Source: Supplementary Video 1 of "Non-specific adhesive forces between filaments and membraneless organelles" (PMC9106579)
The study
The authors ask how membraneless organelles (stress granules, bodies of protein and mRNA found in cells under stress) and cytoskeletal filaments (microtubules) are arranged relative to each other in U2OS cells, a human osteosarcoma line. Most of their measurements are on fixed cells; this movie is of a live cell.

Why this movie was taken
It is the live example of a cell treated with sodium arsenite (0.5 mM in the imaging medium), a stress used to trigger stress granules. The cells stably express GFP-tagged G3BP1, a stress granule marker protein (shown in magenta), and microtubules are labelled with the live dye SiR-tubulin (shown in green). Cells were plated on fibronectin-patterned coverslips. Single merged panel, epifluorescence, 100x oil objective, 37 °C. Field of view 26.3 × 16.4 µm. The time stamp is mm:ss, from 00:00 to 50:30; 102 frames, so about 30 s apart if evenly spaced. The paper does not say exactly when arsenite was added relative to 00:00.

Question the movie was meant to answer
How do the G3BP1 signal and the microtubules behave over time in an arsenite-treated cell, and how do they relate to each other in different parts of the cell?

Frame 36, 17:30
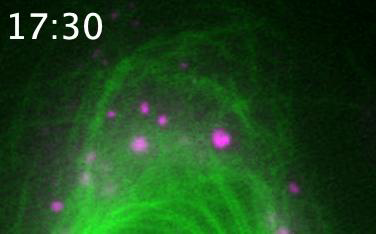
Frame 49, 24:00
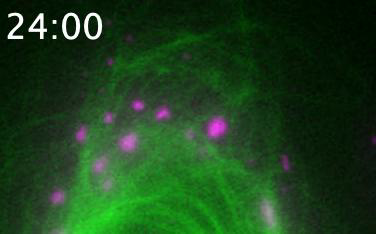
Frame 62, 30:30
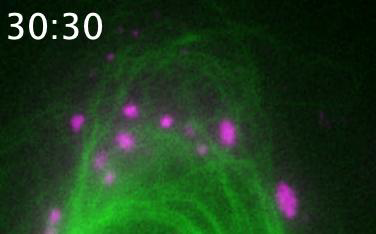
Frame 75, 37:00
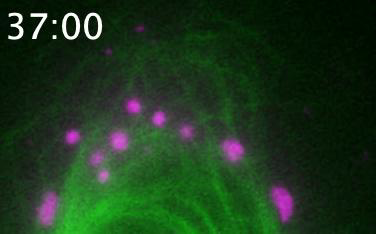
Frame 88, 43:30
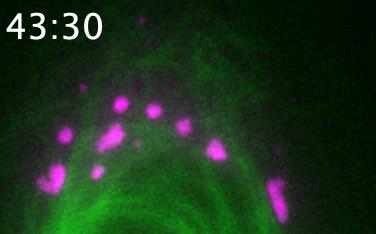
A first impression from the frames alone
Fusions run mostly along the nuclear/microtubule rim and rarely across it. Frames: the first pair in the gap (11:30), the small distal granule joining its neighbour (28:30), the faint distal pair (31:30-34:00), the row pair (39:00-41:30) and the last pair (48:00-50:30) all join along lines roughly parallel to the edge of the dense microtubule array. By contrast, the bright row granule and the distal granule just outside it lie only about 1.6 µm apart, centre to centre, around 28:30-30:00, remain close neighbours for several more minutes, and never fuse. Inference: the medium between granules may be anisotropic. Curved microtubule layers (or ER, or nuclear-rim layers) could let granules slide and meet along the layers but screen them from radial neighbours. Main caveats: granules are already arranged in rim-parallel rows, so most neighbours are tangential by geometry, and radial neighbours may differ in depth.

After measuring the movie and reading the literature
Do stress granules merge along microtubules? Unproven hint
In one stressed cell, six of seven merging granule pairs but only two of seven close pairs that stayed apart lay nearer along than across the local microtubules, yet merging did not clearly follow the nuclear rim and depth could not be checked.

The decisive tests are missing: this is one widefield cell with no depth, no second movie and no live microtubule removal. What follows is seen in projection only.

Stress granules appear near frame 17, collect around the nuclear dome, and some merge. I followed seven joins, including the five the first reader named. That they run along the nuclear rim is only partly right: against a fixed nuclear circle, three of seven run more across than along, and rim-based mean contrasts are weak (p 0.06-0.09).

Local microtubule direction separates the groups better. Six of seven joins, against two of seven close unfused pairs, lie within 45 degrees of it (p=0.051); mean angles are 26 and 50 degrees (p=0.009). The sign holds over 15 filter settings, but p rises to 0.05-0.08 under other scoring or when pairs holding two central granules are dropped. The ruler was chosen after looking and pairs share granules.

The featured radial pair is a poor example of screening. It was under 1.7 um in two of 84 frames, with an edge gap of at least 0.62 um and little signal between. Yet I cannot say distance alone spared it, because other pairs joined within about a frame from gaps up to 1.0 um. Two pairs lying more nearly along the microtubules, D-E and E-G, came as close or closer and also stayed apart, which speaks against a simple along-versus-across rule.

Better evidence for the reader comes from pairs not featured. P-I stayed close for 31 frames and nearly overlapped at frame 77; H-F and B-C also overlapped. None fused, and all lay 45 degrees or more off the microtubules. At frame 57 granule C was nearer to B yet joined D, along the array. Stacking at different depths would look the same, and several of these granules are blurred or faint. My focus test could not decide.

I favour ordinary coalescence, with geometry, network motion and depth deciding who meets, over a direction-dependent medium, which I put at 20%. The cause is untested.

In the text passages, six main figures and supplement parts I read, the source paper shows growth, shape relaxation, elongated microtubule gaps and tubulin at granule surfaces, but not fusion direction. The nearest paper I opened, a review, already holds that microtubules carry granules and promote fusion. Only the directional hint would be new. It needs 3D tracking over many cells, at matched surface gap, with and without microtubules.

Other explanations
1) Direction-dependent medium (microtubule, ER or rim layers guide along, screen across), about 20%. For: gap-matched 26 vs 50 deg, p=0.009; 0 of 3 overlapping unfused pairs clearly aligned (45, 58, 75 deg). Against: p 0.08 when pairs holding B or N are dropped and 0.05-0.08 under other scoring; aligned D-E and E-G stayed apart; 3/7 joins across the rim; no perturbation.
2) Depth difference alone, about 20%. For: widefield; P, H and N look blurred or faint in many frames, and stacking at different heights would give overlap without fusion. Against: nothing decisive; the focus test was uninformative and cannot be replaced here.
3) Chance and post hoc choice alone, about 5%. For: 7 vs 7, shared granules, one-sided tests. Against: same sign in all 15 filters.
4) Microtubules aligned by joining granules through adhesion (consequence, not cause): consistent with the source's adhesion result, not separable here.

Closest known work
Nearest opened: PMC3132543 (passages), review: stress granules travel along microtubules, and microtubule loss reduces their movement and fusion. Same: microtubules promote coalescence. Left as new: only the direction of joining relative to local microtubules, as a 7-vs-7 hint in one cell.
PMC10088059 (passages): ER tubules mark where P-bodies and stress granules divide; fission, not fusion direction.
PMC9106579 (source; passages and figures): adhesion and elongated gaps; no fusion direction.
PMC10104779 (passages): condensate size and coalescence; constrained motion in chromatin slows growth; no orientation.
PMC8613291 (not opened, search abstract only): chromatin network retards nucleolar coalescence.
Ten searches returned no directional fusion measurement in the openings shown.

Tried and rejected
My first reading, that unfused pairs simply never touched, is withdrawn: joins started from last-frame gaps of 0.05-1.00 um, and P-I, H-F and B-C overlapped without fusing. My first unfused set omitted H-F and cut P-I at f76; corrected in checks. Per-frame nuclear circle: unstable, replaced by fixed centre, two tubulin contours and structure tensor. Sharpness covariation as a depth test: uninformative, since fusing pairs G-F and P-B gave -0.07 and 0.28. Peak intensity covaries in all pairs (0.26-0.82), so no depth. Possible join at f18-20 (B1-B2) left out, identity unsure. G-F's earlier close approach (f44-48, about 48 deg, no fusion then) added as an unfused episode: p=0.006.

